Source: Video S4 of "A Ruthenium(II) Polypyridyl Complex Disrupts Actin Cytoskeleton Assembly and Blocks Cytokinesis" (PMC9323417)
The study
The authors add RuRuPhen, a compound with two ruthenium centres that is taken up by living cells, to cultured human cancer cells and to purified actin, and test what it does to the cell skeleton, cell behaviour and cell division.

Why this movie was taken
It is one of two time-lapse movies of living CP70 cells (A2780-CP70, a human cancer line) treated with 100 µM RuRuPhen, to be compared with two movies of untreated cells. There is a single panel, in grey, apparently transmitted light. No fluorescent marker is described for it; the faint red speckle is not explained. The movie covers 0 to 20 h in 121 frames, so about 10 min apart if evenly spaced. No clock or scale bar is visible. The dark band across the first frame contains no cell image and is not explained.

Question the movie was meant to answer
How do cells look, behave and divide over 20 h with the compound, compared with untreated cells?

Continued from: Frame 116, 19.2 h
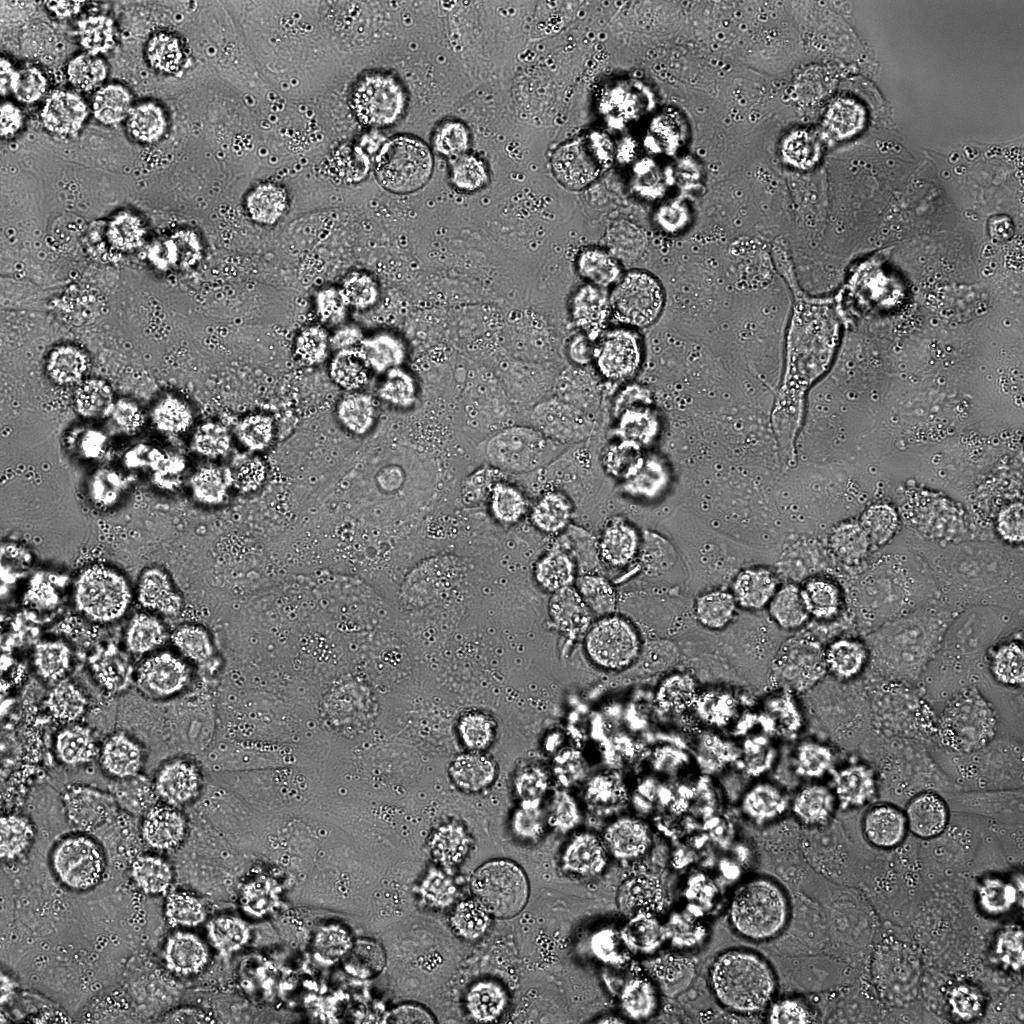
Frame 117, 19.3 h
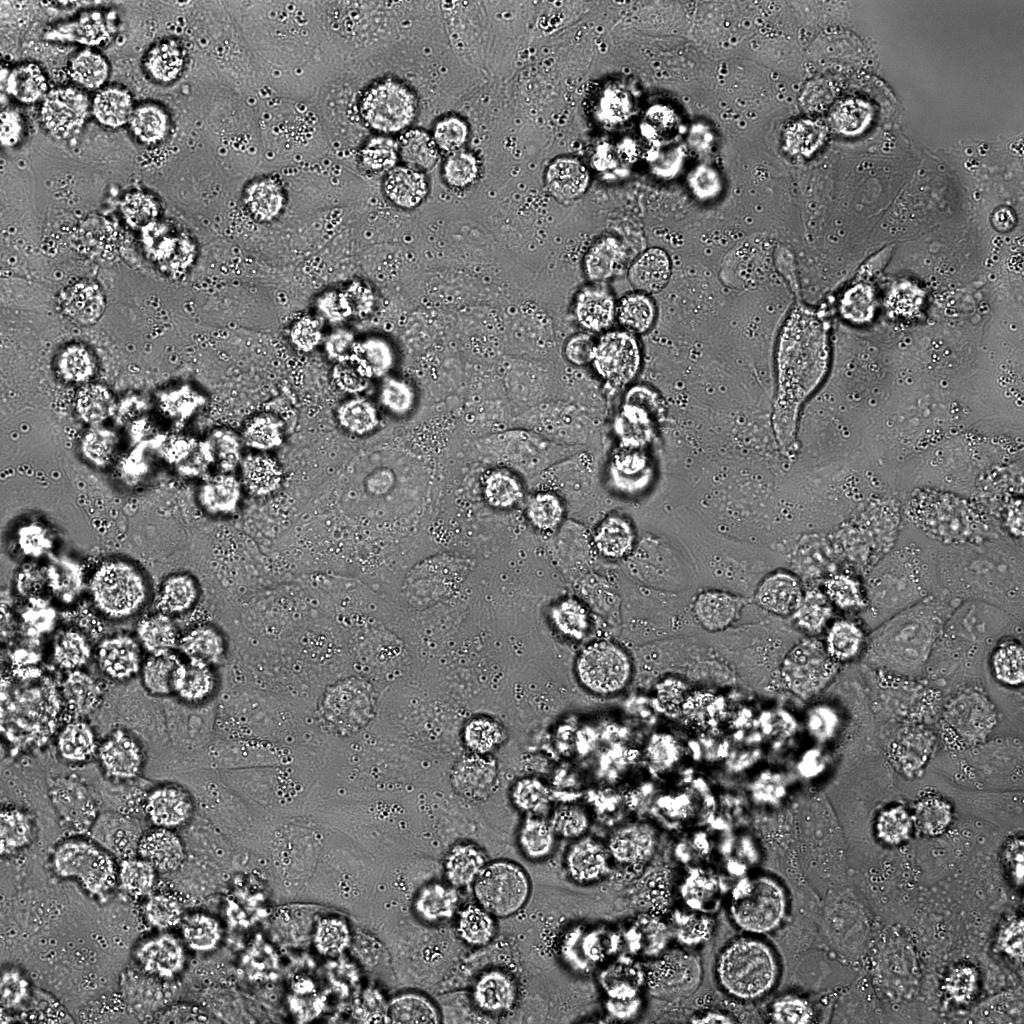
Cytokinesis continues at 19.3 h and is caught in progress at lower left. There, the sphere with the probable metaphase plate has lengthened and is notched on one side within ten minutes, as expected when anaphase separates the chromosomes and a contractile ring begins to furrow the cortex. The large smooth sphere near the top has become two cells, as has the one on the right of the central chain; the older sphere at the top edge stays whole. Below the large aggregate, another sphere shows a bar, probably its metaphase plate. On the left, a flat granular cell gathers into a compact round outline, probably entering mitosis.

Spreading also persists: an earlier pair at the right flattens, and a round cell nearby becomes angular with a short process.

The tailed cell's two neighbours have separated again, so drift now seems likelier than the actomyosin pulling I suggested. The left-hand sphere stays undivided, apparently after about seven hours, still a candidate for mitotic delay or early death.

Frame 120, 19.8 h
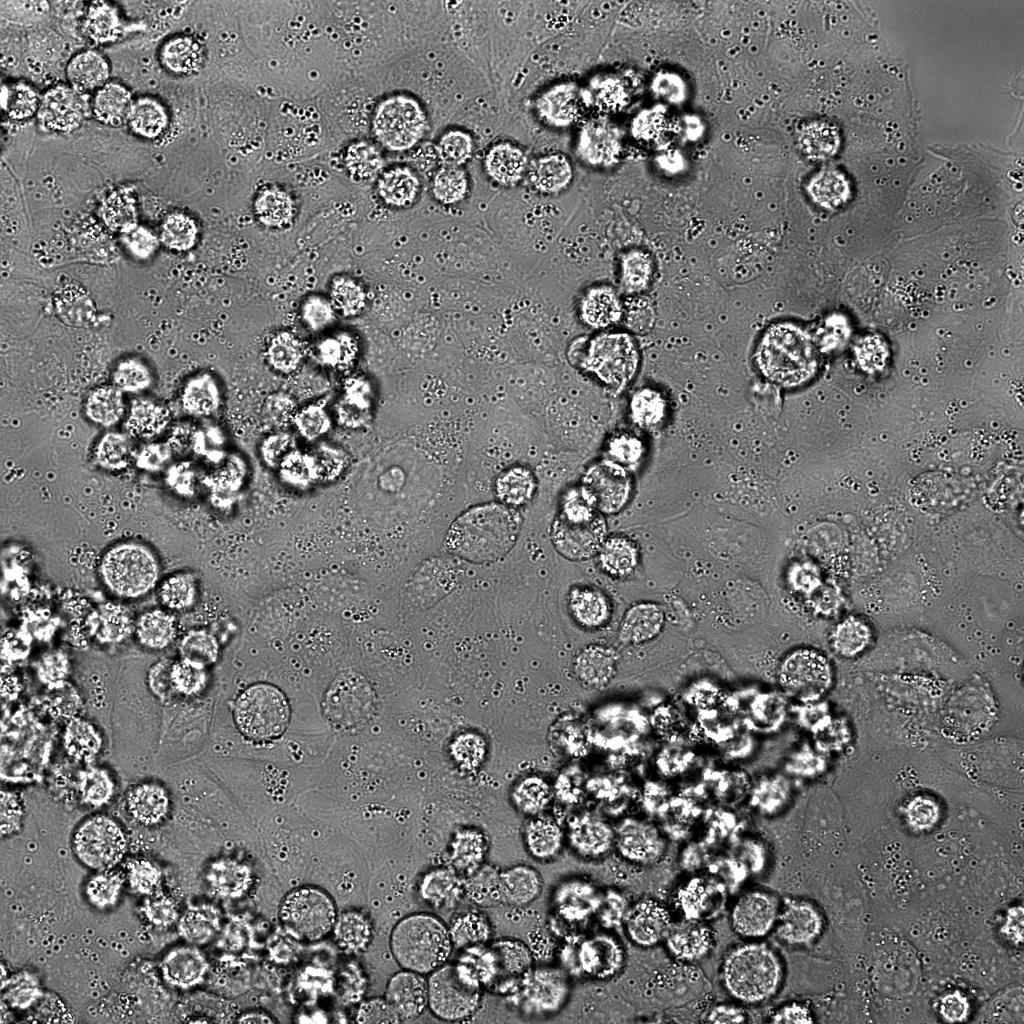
Mitotic entry now reaches the tailed cell, the clearest example of spreading so far. Its arms and tail withdraw by 19.5 h, and by 19.7 h it is a large sphere with a bar inside, probably the metaphase plate, trailing retraction fibres where the tail was anchored. Adhesion release and cortical contraction therefore still act quickly near 20 h. On the left, a flat granular cell becomes a smooth sphere within ten minutes, and another rounds beside the large aggregate.

Spindle and ring also complete their work. The notched lower-left cell is apparently two by 19.5 h, as is the mid-sheet sphere above the aggregate, whose daughters are already flattening. Below the aggregate, one sphere elongates at 19.7 h, probably in anaphase, and is two cells ten minutes later, while the barred sphere beside it has not yet divided.

The left-hand sphere remains undivided after about seven and a half hours, and many clustered cells stay round. In the untreated companion movie most cells are still flat at this time, but that field began sparser, so crowding could explain the clusters here.

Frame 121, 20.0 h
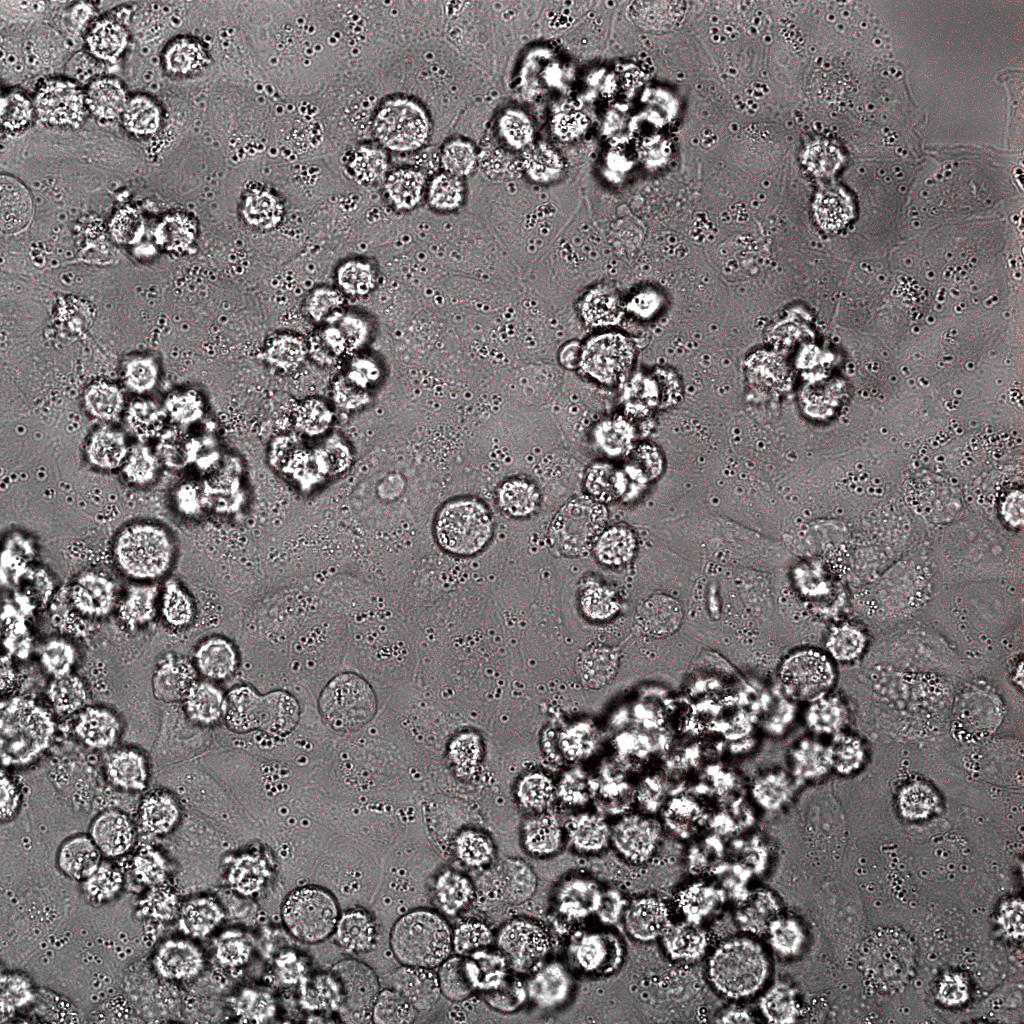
Cytokinesis is caught directly as the movie reaches 20 h: a smooth sphere on the left, away from the large aggregate, is now a waisted dumbbell, its cortex indented on both sides where an actin-myosin ring is probably constricting. Its granular, rounded neighbour has become a smooth, sharp-edged sphere, and the oval cell by the central chain has also rounded, so mitotic cortical tension still builds within ten minutes.

The formerly tailed cell no longer shows its barred sphere; two granular, lumpy cells beside its round neighbours are probably its daughters, though crowding hides the boundary. At lower left, another large sphere has become two.

The left-hand sphere shifts with its cluster but stays undivided after nearly eight hours, the one at the top edge after nearly four, and many aggregated cells remain round. This sheet therefore shows no general block to rounding, furrowing or separation. Speckle has returned but is no stronger over cells than over smooth areas, so again nothing shows that the compound is inside these cells.

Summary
CP70 cells kept running the adhesion–mitosis cycle for 20 h, while a growing fraction stayed round. In flat cells, actin-based adhesion and lamellae hold the margins out. At mitosis, adhesions release and cortical actomyosin rounds the cell, then a spindle and contractile ring make two daughters, which normally respread.

At 0 h most visible cells were flat and few were round. From 0.2 h spheres became pairs, and from about 4 h rounding to separation often took half an hour to an hour. Many daughters flattened within about an hour. By 7.7 h round cells stood in small clusters, and one probable multipolar division followed at 9.7 h. The central gap, open at 7.7 h, was largely covered by 16.3 h, so spreading or movement continued. Divisions were frequent from 15 to 20 h, with a furrowing dumbbell at 20.0 h. Round cells and aggregates covered much of the sheet by then, probably through division, crowding and poor re-adhesion together.

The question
This movie probably shows the untreated baseline, not treated cells, so its label needs checking. Its number rests only on file order. Two companion movies contain needle-like deposits in the medium, red emission that increases over the movie in some cells or clumps, and little population growth; RuRuPhen-type complexes luminesce in cells (PMC4298790). Here there are no needles, and the faint red in the first and last frames is spread evenly like noise. The remaining companion fills its gaps by division as this one does, though one debris-laden cluster there is red.

Behaviour agrees. In CP70 cells the compound is reported to hinder actin assembly, block late cytokinesis and reduce motility (PMC9890726). Cells here separate repeatedly, as at 0.2 h and 18.7 h, and the tailed cell spreads by 18.8 h. Over one hour the field rearranges more completely than in any companion. If the dish was in fact treated, the compound failed to block division here. Round clusters at 16.3–20.0 h exceed those in the sparser untreated companion, and crowding is the simplest explanation. Absence of visible emission is not proof of absence of compound, and actin itself is not visible.

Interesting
1. One large left-hand sphere stays undivided from 12.3 h to the end (7.7 h), and another at the top edge from 16.3 h, while neighbours divide. They could be arrested in mitosis, polyploid or dying. I am fairly sure of their persistence but unsure of the cause. Histone and tubulin reporters with a death dye would separate these.

2. Some sisters flatten quickly while others remain round in chains and clusters; one pair above the central gap stayed round from at least 9.7 h beyond 14.7 h. Cell–cell adhesion may outlast substrate grip, or daughters may simply land on other cells. The difference is clear but the mechanism is a guess. Paxillin and E-cadherin reporters and sparse plating would test it.

3. A very large, flat cell with one conspicuous oval body near the centre-left can be followed from about 4 h to 20.0 h without dividing, while small cells around it cycle. The body may be a nucleolus in a polyploid or senescent-like cell, or a vacuole. I am fairly sure it is one cell but unsure what the body is. DNA and fibrillarin staining would identify it.

